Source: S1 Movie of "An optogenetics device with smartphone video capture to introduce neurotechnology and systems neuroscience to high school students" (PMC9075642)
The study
The authors build a low-cost Arduino device that triggers a red LED while a smartphone films a fruit fly through a stereoscope eyepiece, and test it on adult Drosophila before using it in a school workshop.

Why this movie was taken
It is an example from device validation with giant fiber (GF) neurons, a pair of descending neurons linking the brain to the ventral nerve cord. The fly should be GF-split-Gal4 driving UAS-CsChrimson, a channelrhodopsin opened by red light, and retinal-fed; the caption does not state genotype or food. One 2 to 3-day-old fly is glued by the notum to a 0.1 mm tungsten wire and given a small white piece of Kimwipe. Single view, ordinary light, no fluorescent marker imaged. By protocol, a 300 ms, 627 nm light pulse comes 1.5 s after the recording trigger. A slow-motion app simulates 1000 frames per second, so many frames may be interpolated or repeated; true frame timing and scale are not given.

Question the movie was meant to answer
What, if anything, do the fly's legs, wings and body do before, during and after the light pulse?

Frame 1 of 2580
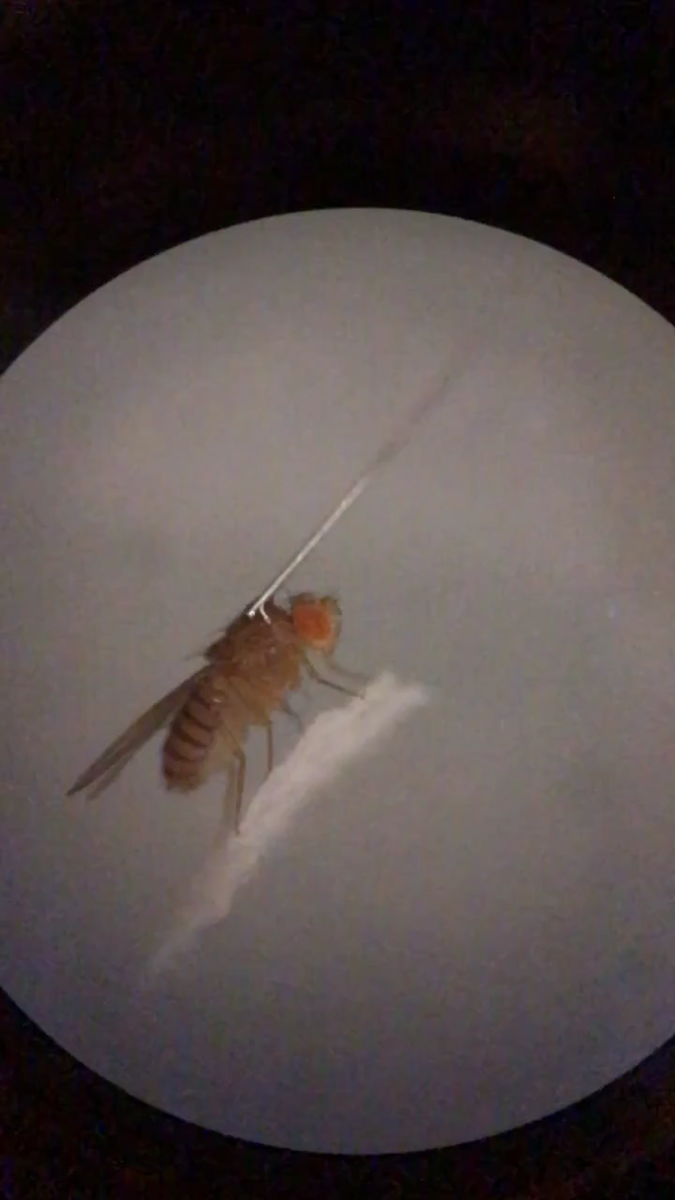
The fly is in a quiet, non-flying posture, its wings folded back over the abdomen and several legs reaching to or holding the Kimwipe. In tethered flies, tarsal contact with a support is known to suppress flight, so the paper probably helps hold this state. The tungsten wire fixes the notum, so a jump cannot carry the body away and should appear instead as leg extension, loss of the paper or wing movement.

The circuit under test is the fly's fast escape pathway. From other work, the paired giant fibers collect visual looming and mechanosensory input in the brain and send large axons to the thoracic ganglia. There, mixed electrical and cholinergic synapses drive the motor neuron of the tergotrochanteral muscle, which extends the middle legs for take-off, and, through the peripherally synapsing interneuron, the motor neurons of the dorsal longitudinal muscles, which depress the wings. If this fly carries CsChrimson and retinal as intended, red light should depolarize the giant fibers directly, bypassing their sensory input.

No red illumination is apparent yet, so this posture serves as the baseline. A single frame cannot show whether the legs are still or shifting, and neural activity is not imaged, so any firing must be inferred from behaviour.

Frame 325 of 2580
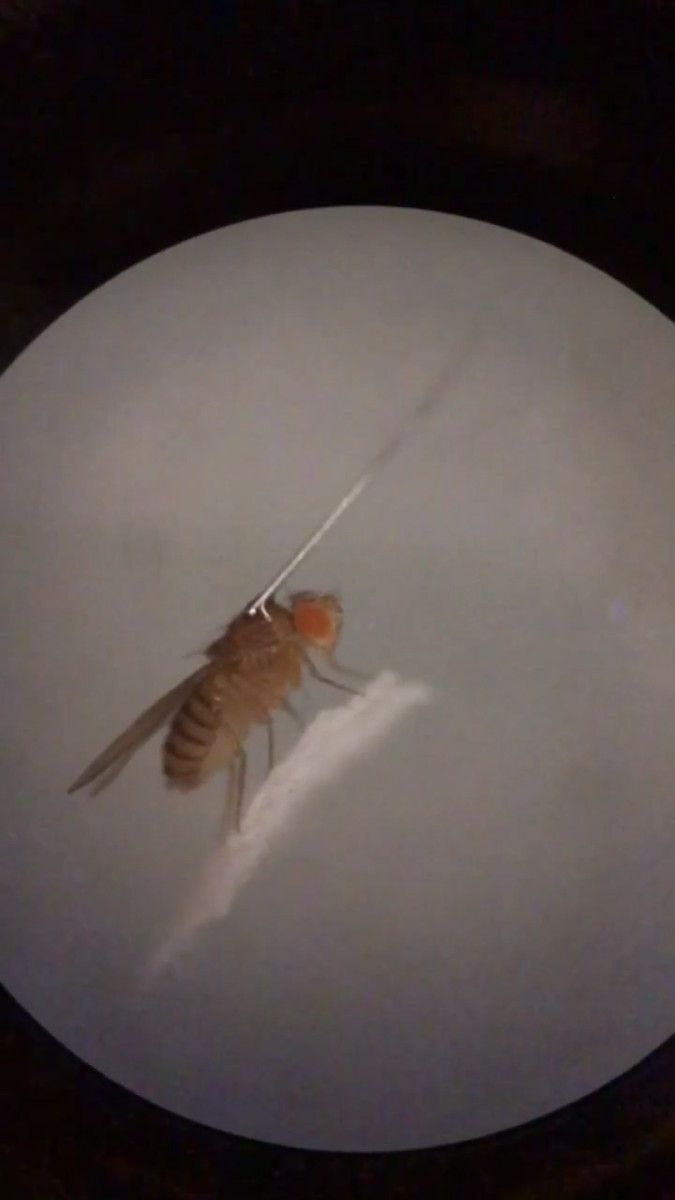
The fly stays at rest, gripping the Kimwipe without walking on it or turning it. The legs keep the same contacts, the wings stay folded, and the head and abdomen hold their posture. This settles the question left by the first note: the legs are essentially still before stimulation, apart from any twitch too brief for these samples to catch.

Holding still is probably not muscular silence. Slow leg motor neurons likely keep up a low, steady tension, with load and touch feedback from the legs and tarsi helping to stabilise the grip. In contrast, giant fibers are usually silent in a resting fly and fire only when strong input takes them past a high threshold. The absence of leg extension or wing opening fits that quiet state but does not prove it. No red pulse is visible yet, so the paper and mount have not by themselves provoked a visible escape, giving a steady baseline.

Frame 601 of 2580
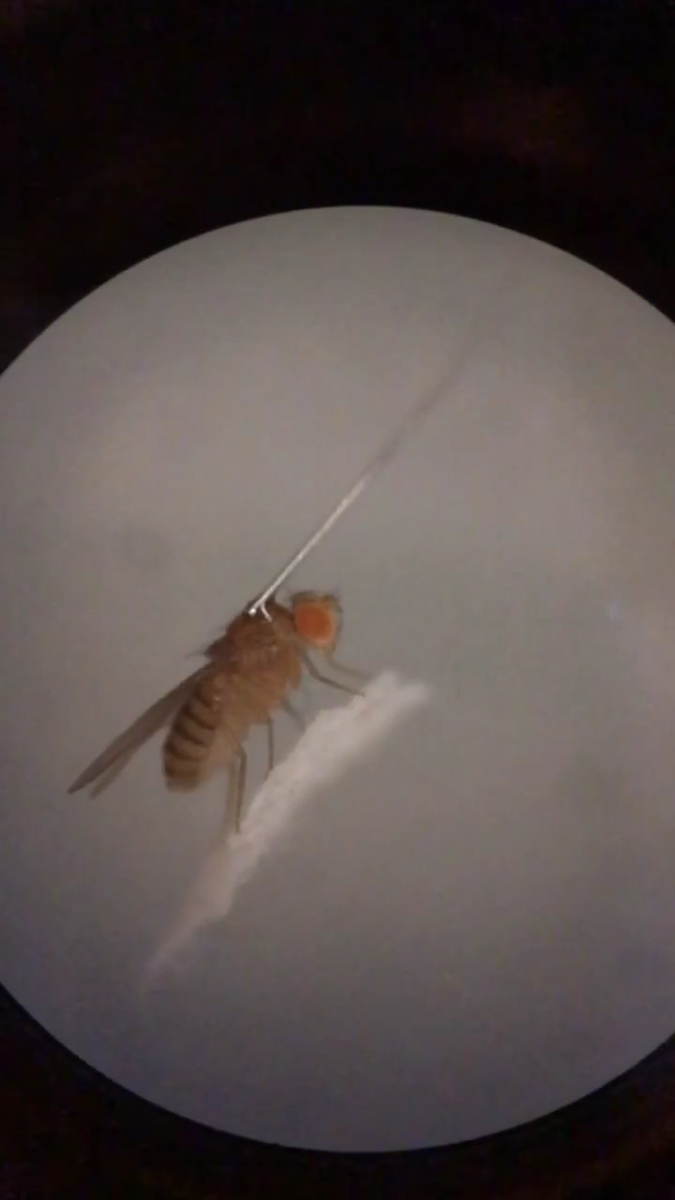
The fly is still resting, with no visible change in grip, wing folding, head angle or abdomen, so the behavioural baseline continues. No red pulse is visible yet.

The continued calm also bears on the viewing light. CsChrimson absorbs broadly, so white light could in principle open some channels in the giant fibers, if this fly carries the channel and has retinal. Any such current is evidently not producing a visible escape here. It is probably too weak to bring these high-threshold neurons to spiking, although the fly could also lack enough functional channel, and stillness alone cannot separate these explanations. The samples could still miss a very brief twitch between them. A leg kick or wing opening that begins with the red pulse would therefore stand out clearly from this background.

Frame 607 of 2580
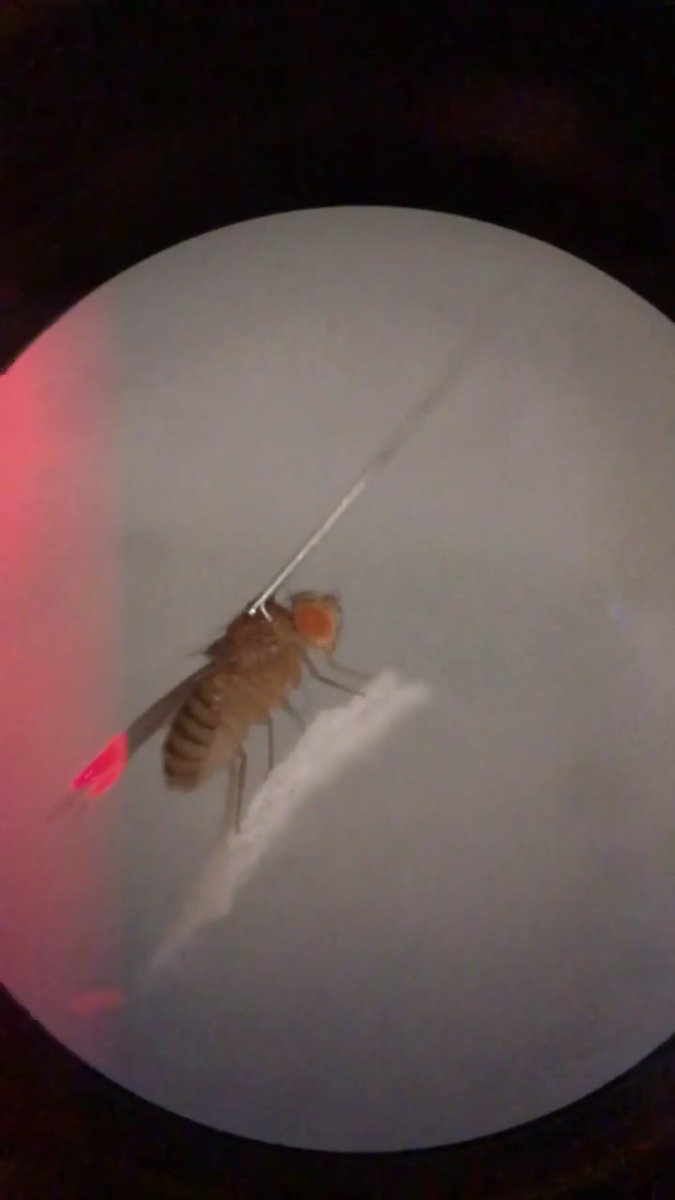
The red pulse has just begun, and the fly has not yet visibly responded. The legs keep their hold on the Kimwipe, and the head, abdomen and wing bases hold their posture. The light appears to reach only the wing tips, but the sharp straight border suggests the LED came on partway through the camera's line-by-line readout. Head and thorax were therefore probably recorded just before onset, so their stillness here is not a failed response.

If CsChrimson is present and functional, 627 nm light passing through the cuticle should now open it in the giant fibers, letting in cations and depolarizing them toward spike threshold. From other work, channels of this type open within milliseconds, and a giant fiber spike reaches the jump muscle in about another millisecond. Charging the neuron to threshold probably takes most of the delay. A faint extra outline by the wing tips could be early motion or only a shadow, so I would not call it wing opening.

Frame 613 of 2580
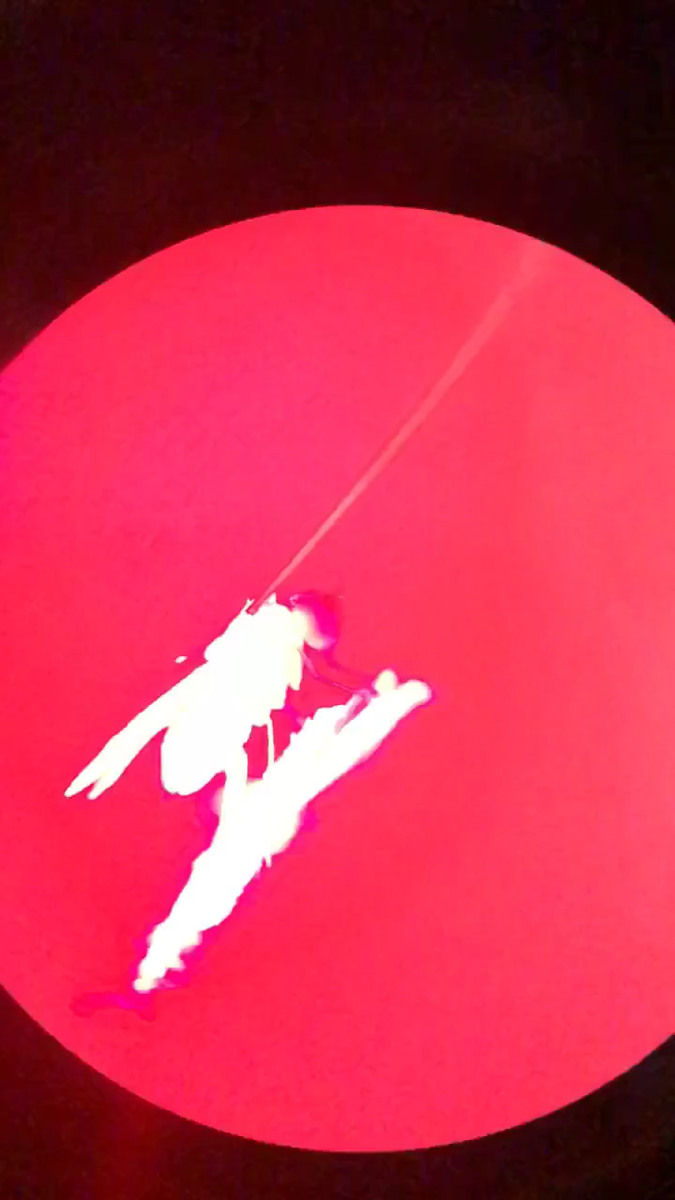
The fly is now under the full red pulse but shows no clear escape yet. The middle and hind legs still meet the Kimwipe in the same places, the paper has not been pushed away, and the wings remain back over the abdomen. Their two tips were already separate at rest, so they do not show opening, although glare from overexposure hides small movements. The whole field being lit supports the earlier reading that the pulse began partway through camera readout.

If CsChrimson is functional, the giant fibers should be depolarizing. The thorax and abdomen scatter far more light toward the camera than the head, which probably lies partly shaded. The channel could be driven in the brain dendrites or, if it reaches the axons, in the thoracic ganglia. Too few true frames have probably passed to call this a failure: channel charging, spiking, muscle contraction and movement of the loaded leg each add delay.

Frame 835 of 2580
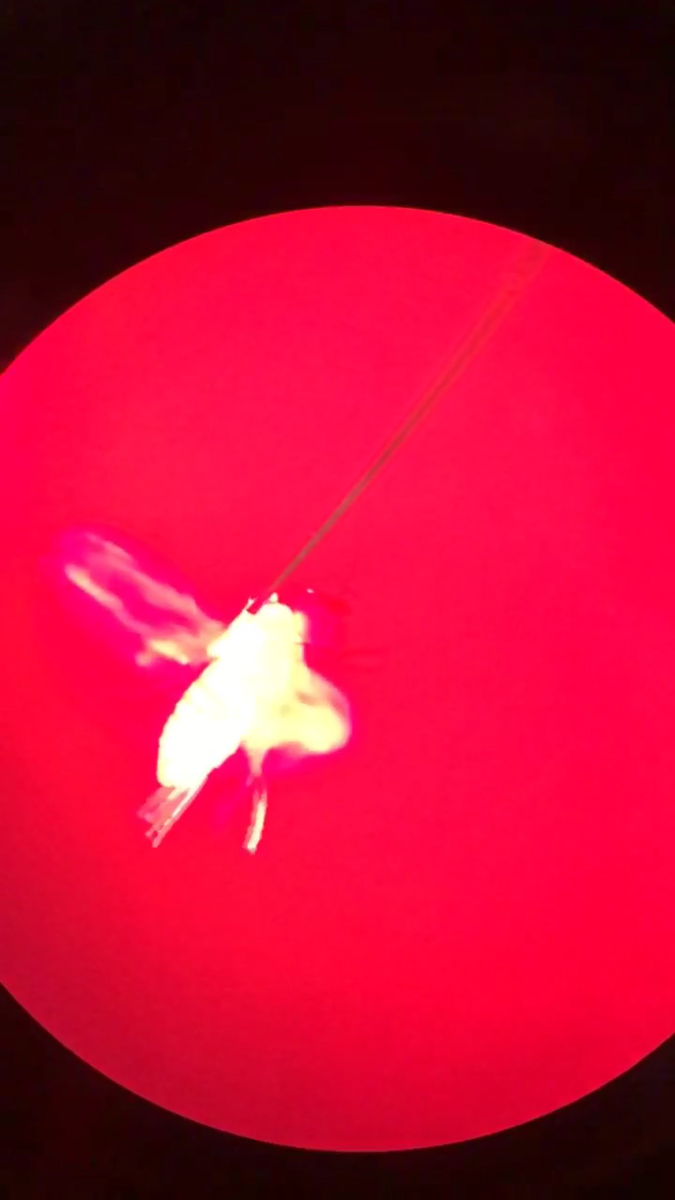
The fly has escaped and is now in tethered flight. It kept its grip and folded wings for about 100 movie frames of the pulse. Then, between frames 706 and 711, the paper lurched away from the legs and the wings left their resting place. By 716 the paper was falling clear and a wing was spread, and by 721 the paper was gone. Paper and wings move within the same five-frame step and the frames are blended, so which moved first is unresolved.

This fits giant fibers driving the jump muscle, so that leg extension throws off the paper: the launch is recorded, but the leg stroke itself is lost in blur. A giant fiber spike normally evokes only a brief wing-muscle twitch. From about frame 756 both wings keep a broad blur, so the flight motor has probably engaged, with stretch-activated muscles driving the beats. Losing tarsal contact probably helped, by removing a brake on flight.

The leg hanging below the thorax, probably a middle leg from its place at release, is drawn in around frames 776–781 and 816 and put out again each time, so kicking or flailing continues. The pulse is still on, so light-sustained and self-sustained flight cannot be separated. Without a retinal-free control, startle by visible red light also remains possible.

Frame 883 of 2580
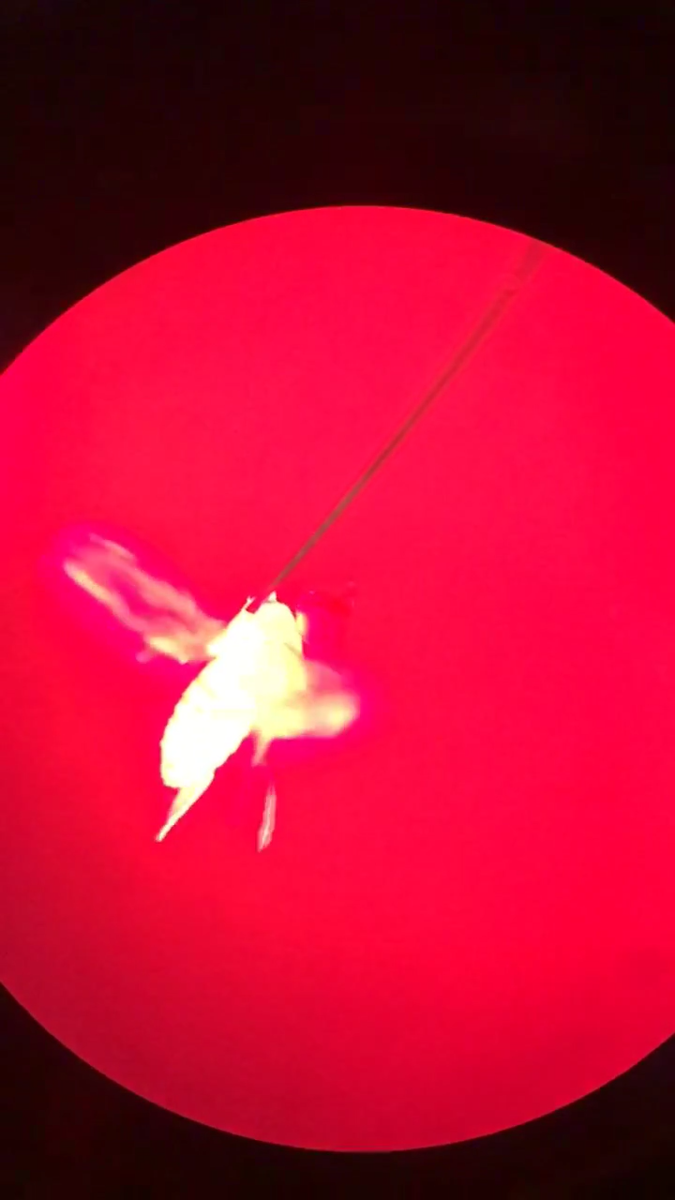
The fly keeps flying under the continuing red pulse while one leg repeats its cycle of withdrawal and extension. Both wings stay spread and blurred. The leg hanging below the thorax is extended until about frame 846, drawn in at 851–856, and out again by about 866–881. This comes some 38 movie frames after the previous withdrawal, which matches the spacing before it, so the movement is roughly rhythmic at about 40 ms per cycle at the nominal rate. The legs beside the abdomen tip shift from a visible pair to a single outline, so one has either folded in or moved behind the other.

The wings and legs are probably under separate motor control: stretch-activated power muscles sustain the beat while leg motor neurons move limbs that no longer have a support. From its position, the cycling leg is probably a middle leg, the one the giant fiber pathway extends through the jump muscle. Repeated giant fiber firing is therefore one candidate for the re-extensions, and a thoracic leg rhythm or struggling is another; neither is measured here. Ghosted outlines suggest blended frames, so neither the leg's peak speed nor wingbeat frequency can be measured. With the light still on, flight persistence remains untested.

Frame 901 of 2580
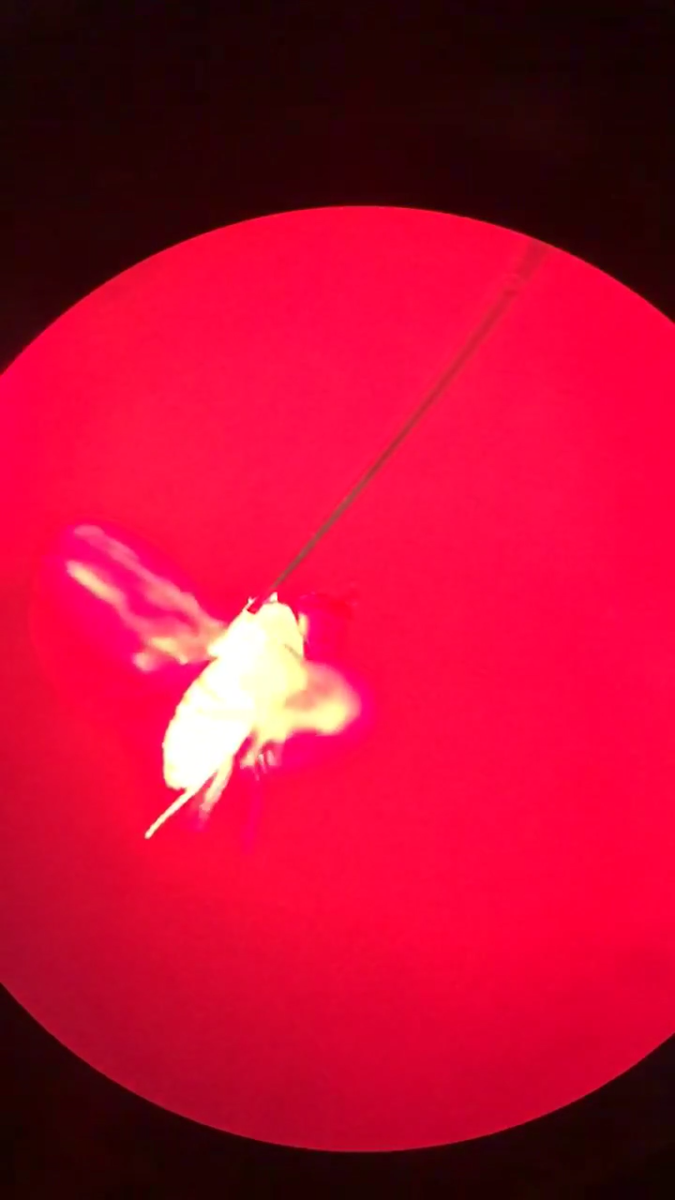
The fly keeps flying under the red pulse while its legs reposition again. The hanging leg, still extended at about frame 891, is drawn in by 896–901, leaving only a faint ghost of the straight leg. Over the same period, the single outline beside the abdomen tip separates into two legs, which supports overlap over folding as the reason one seemed to vanish earlier.

This is at least the fourth clear withdrawal since the paper was lost, at intervals of roughly 35–50 movie frames, so a one-off escape kick cannot explain it. Flexion is opposite to the middle-leg extension driven by the jump muscle, so thoracic leg circuits must at least pull the leg back each time. The re-extensions could be part of the same flailing now that the tarsi are unloaded, or could be renewed kicks if the light makes the giant fibers fire repeatedly. The wings stay spread and blurred; their changing streaks do not show a change in stroke. At the nominal rate, the 300 ms pulse should end within a few frames, when flight and the leg cycle can be tested without the light.

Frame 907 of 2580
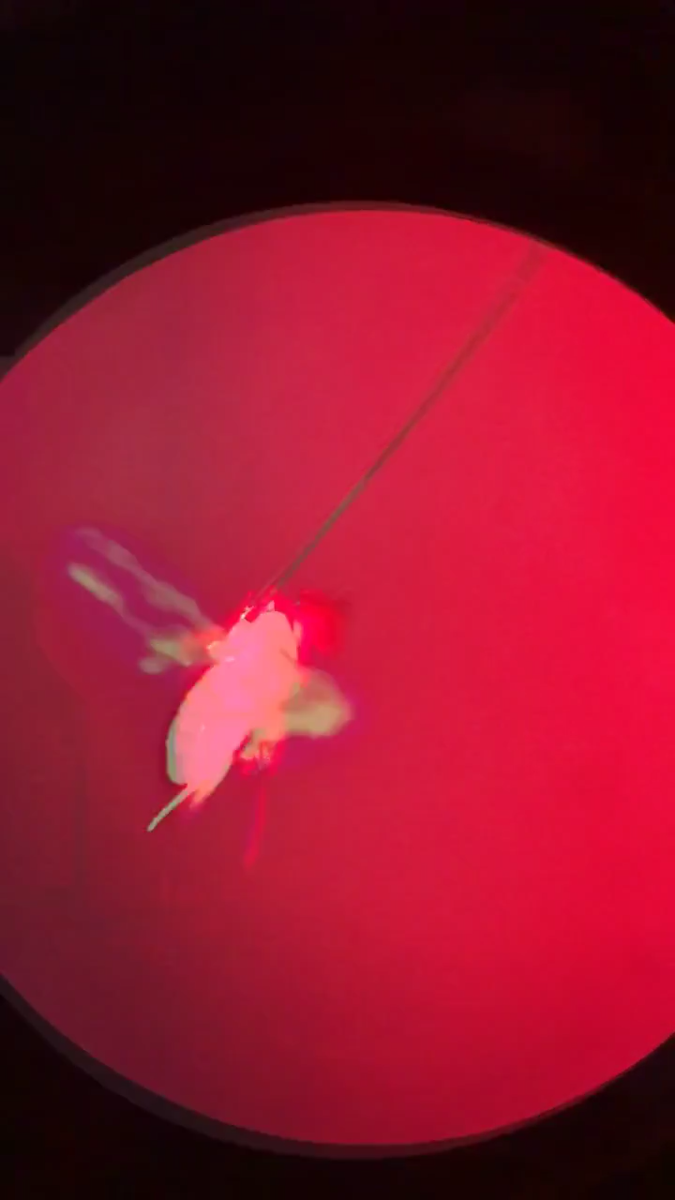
The fly is still in flight posture as the red pulse ends, with both wings spread and blurred while the illumination falls. This does not yet show self-sustained flight, because the dimmed image is probably a blend of the last lit and first unlit exposures. From other work, Chrimson channels close over tens of milliseconds (about 25 ms in cultured cells, PMC5931537), so any giant fiber depolarization could briefly outlast the light.

The straight hanging leg looks stronger again and one leg beside the abdomen tip has faded, but blending could produce both, so I would not call either a new movement.

The pulse spans about 300 frames, matching its 300 ms setting and supporting roughly 1 ms per movie frame. The escape at frames 706–711 therefore began about 100–105 ms after onset. That is slow beside giant fiber transmission, in which one spike reaches the jump muscle in about a millisecond (PMC12115834). It suggests slow charging to threshold or a different route, such as visual startle. Continued flight well after offset would point to a self-sustaining flight motor.

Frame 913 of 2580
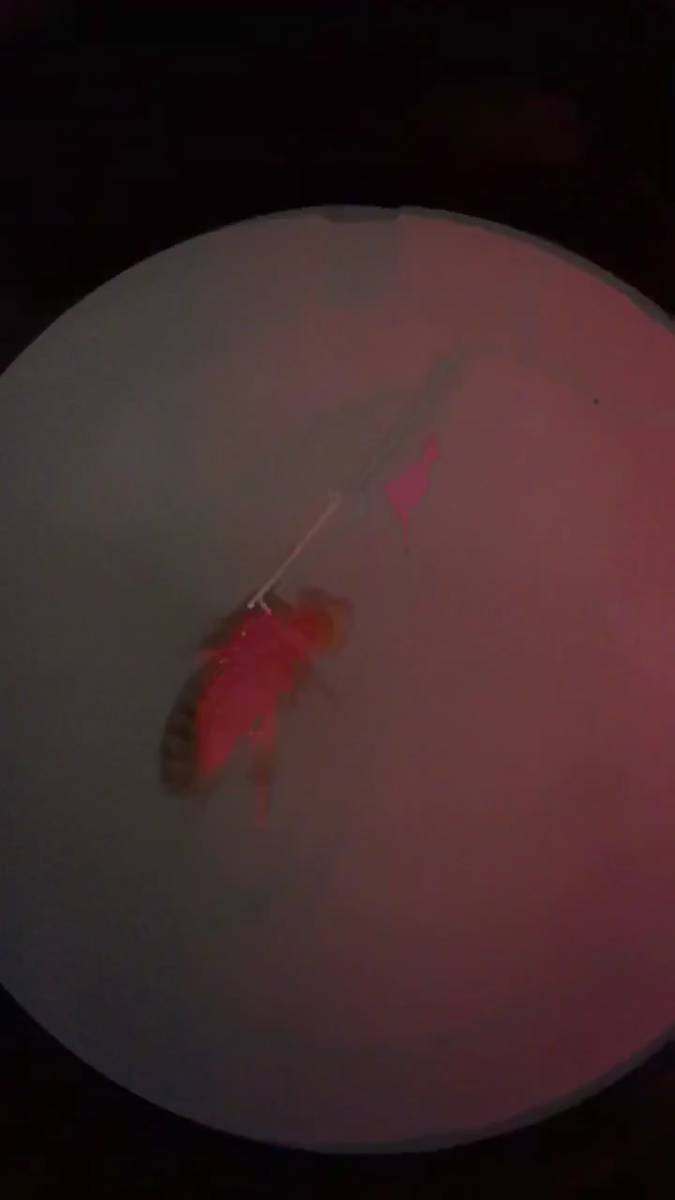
The red drive to the fly has now ended, and this is the first view of it essentially without the pulse, but it does not yet show whether flight continues. The wings are not distinguishable. The abdominal bands show clearly with no obvious folded wing over them, which is more consistent with wings still out and perhaps beating than with a return to rest. Fast, thin wings could simply be lost in this underexposed image, so their disappearance is not evidence of stopping. One leg still hangs below the body, and the Kimwipe has not been regained; the reddish patch beside the wire is probably image carry-over.

Only a few milliseconds have passed at the nominal rate. If CsChrimson was driving the giant fibers, some channels are probably still closing, so residual depolarization remains possible. A flight motor already running would not need that input: in other work, modest, asynchronous motor neuron firing keeps the muscles calcium-activated while stretch times each beat.

